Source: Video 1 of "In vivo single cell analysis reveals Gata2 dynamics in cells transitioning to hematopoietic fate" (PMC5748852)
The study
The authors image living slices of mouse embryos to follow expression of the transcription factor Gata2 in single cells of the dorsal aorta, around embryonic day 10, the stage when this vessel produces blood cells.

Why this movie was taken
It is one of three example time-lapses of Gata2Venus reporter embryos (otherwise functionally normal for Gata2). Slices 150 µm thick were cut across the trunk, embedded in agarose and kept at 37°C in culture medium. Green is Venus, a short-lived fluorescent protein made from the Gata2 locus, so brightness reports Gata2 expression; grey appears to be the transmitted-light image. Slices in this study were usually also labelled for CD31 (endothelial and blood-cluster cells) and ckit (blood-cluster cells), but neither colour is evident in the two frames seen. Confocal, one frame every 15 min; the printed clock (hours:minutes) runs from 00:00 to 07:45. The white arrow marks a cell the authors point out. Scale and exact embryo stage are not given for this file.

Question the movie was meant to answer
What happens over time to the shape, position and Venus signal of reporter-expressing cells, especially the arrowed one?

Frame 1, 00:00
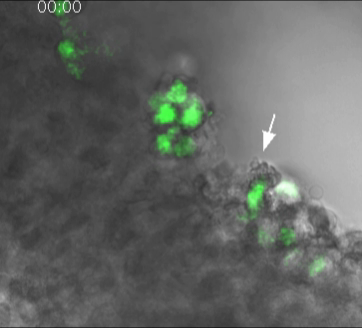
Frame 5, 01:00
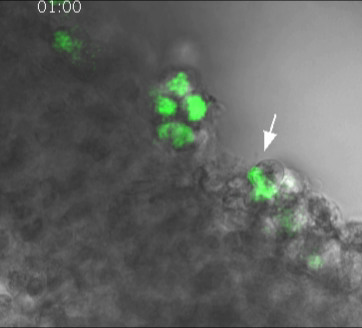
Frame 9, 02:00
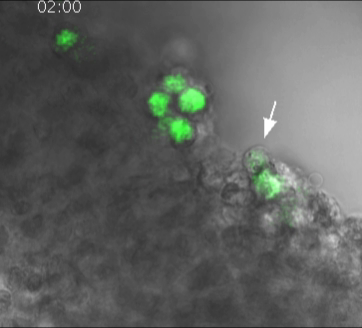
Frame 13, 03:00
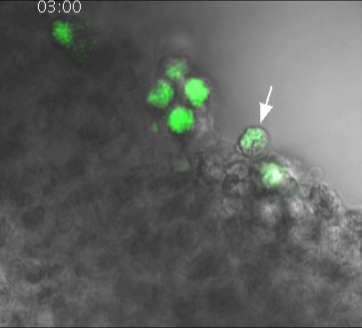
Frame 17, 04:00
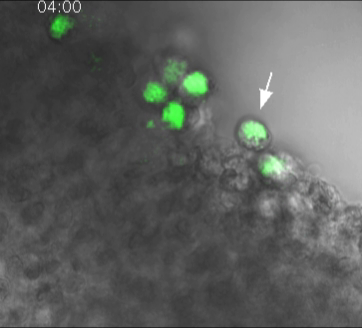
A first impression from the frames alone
Venus goes up, down and up again, and the second rise coincides with separation from the wall. Frames: Venus is almost absent at 00:00, present by 00:45, at its lowest at 02:15-02:30, brighter at 02:45 when a gap first separates the cell from its in-wall partner, and high at 03:45-04:30. Most cluster cells do not follow this course. Knowledge: Gata2 is needed for blood formation from the aortic wall, and a short-lived reporter can show falls as well as rises. Inference: Gata2 may fall while the cell rounds and be expressed again once contact or cortical tension is lost, which would link adhesion to expression. The weakness is that the 02:45 jump happens within one frame, the lowest cluster cell also brightens then, and the cell's identity before 02:00 is uncertain.

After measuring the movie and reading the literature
Blood-forming cell's Gata2 glow rises, falls, rises again
In one emerging blood cell the glow reporting Gata2 rises, falls and rises again around the time it leaves its neighbour; the authors already plotted these pulses, and a link between pulse and separation is not supported by the other two movies.

Cells leaving the wall of the mouse aorta to become blood pass through a stage in which Gata2 goes up and down. The first reader saw this in the arrowed cell and proposed that the second rise is tied to separation. The tests that would decide cause, summed 3D Venus, many cells aligned to release, and nascent RNA, cannot be run on these files.

The course is in the pixels. Venus in the cell's disc goes from 6 to 47 by 01:00, falls to 16-19 at 02:00-02:30, doubles to 37 at 02:45 and reaches 65 by 04:15-04:30. Radius and clipping do not explain it. Separation is real: distance to the partner jumps from 32 to 38.5 px at 02:45, with a green gap already at 02:30.

Three cautions apply. At 00:00 the arrow marks a dark blebbing body and at 01:00 two bodies share one green hourglass, so the "absent" start is uncertain. One of four cluster cells jumps in the same step and focus drifts from 02:15. The step itself is mostly lit area, 1.75-fold, rather than brightness, 1.3-fold, as expected if more of the freed cell enters the displayed plane.

The paper's Fig. 2Ai shows this cell's volumetric mean: the same two peaks and trough, flat at 86-88 until 3.0 h, then about 126 by 4 h. So a real pulse of about 1.6-fold starts 15-45 min after the gap. This does not disprove an earlier rise in total Venus, because the mean is divided by volume. Agreement is also imperfect: step changes match weakly, and arrowed-plus-partner signal fits the trace better than the arrowed cell alone. The pulse is ordinary in size and spacing for bulging cells.

A rise beside a clear separation occurs in 1 of 3 arrowed cells. In Video 3 the cell brightens 2.8-fold without visible separation. In Video 2 summed green rises before the cell shifts, and the late peak is compaction: area falls about 30% while the sum is steady. Division, which dims Venus in Fig. S4, is not fully excluded here.

The authors report alternating Venus during transition and propose a Notch-Hes1-Gata2 loop. I found no passage or viewed figure aligning pulses to separation. The pulses are therefore in the source paper; contact loss as a trigger is an untested idea from one cell. Aligning the authors' 13 events to separation with summed 3D Venus would decide it.

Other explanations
1. Lost contact or tension switches Gata2 on. For: the rise follows the gap (1 of 1 here). Against: 0 of 2 other movies; the short lag leaves little time for transcription and maturation. About 6%.
2. Focus, depth or rolling alone makes the whole second rise. For: sharpness loss, one cluster cell jumping, lit-area change, patchy Venus. Against: volumetric MFI rises 1.6-fold. About 15%; likely a contributor at 02:45.
3. Object merging makes the first pulse and its fall. For: the hourglass at 01:00; arrowed-plus-partner signal matches the printed trace better (r=0.70, best of 32 circular shifts) than the arrowed cell alone (r=0.11, rank 9 of 32). This also means the printed trace may not be purely this cell. Against: authors inspected tracks and plotted MFI against voxel number. About 40% as a contributor.
4. Division. For: hourglass then two bodies resembles Fig. S4, where Venus dims during division. Against: two unequal bodies already at 00:45; authors exclude mitotic cells. About 10%; not testable without a nuclear marker.
5. Compaction. Clear in Video 2; against it here, lit area and sum both rise.
6. Identity swap in frames 1-4: the printed trace is about 119 by 00:15 while the arrowed body is dark. About 50%.

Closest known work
PMC5748852 (opened): same cell, same trace, pulsatile Gata2 reporter during EHT. What is left as new is only the timing relative to separation, and that is not supported.
PMC8505554 (opened): abstract from the same group restating pulsatile Gata2Venus; no separation timing in the passages read.
PMC11136496 (opened in part): zebrafish EHT release and polarity; Gata2 only cited as upstream in the passages read.
PMC6066910 (opened in part): GATA2 promotes human EHT in culture; no single-cell release timing found.
PMC4519987, PMC5658089 (search abstracts only): arterial or Notch programme changes in EHT.

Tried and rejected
Clipping at the trough or step: rejected. Disc size: rejected. Whole-field gain change at 02:45: rejected, three of four cluster cells and the partner do not rise. Compaction in Video 1: rejected. My earlier use of the flat MFI at 02:45 as decisive: withdrawn, because MFI is size-normalised. Frame-to-frame agreement of movie and printed trace, frames 9-32: weak (r=0.18, p about 0.19), although levels over frames 9-19 agree (r=0.82). A check failed on an indexing error and was rerun as a check. Searches for Gata2 with detachment found no direct match.

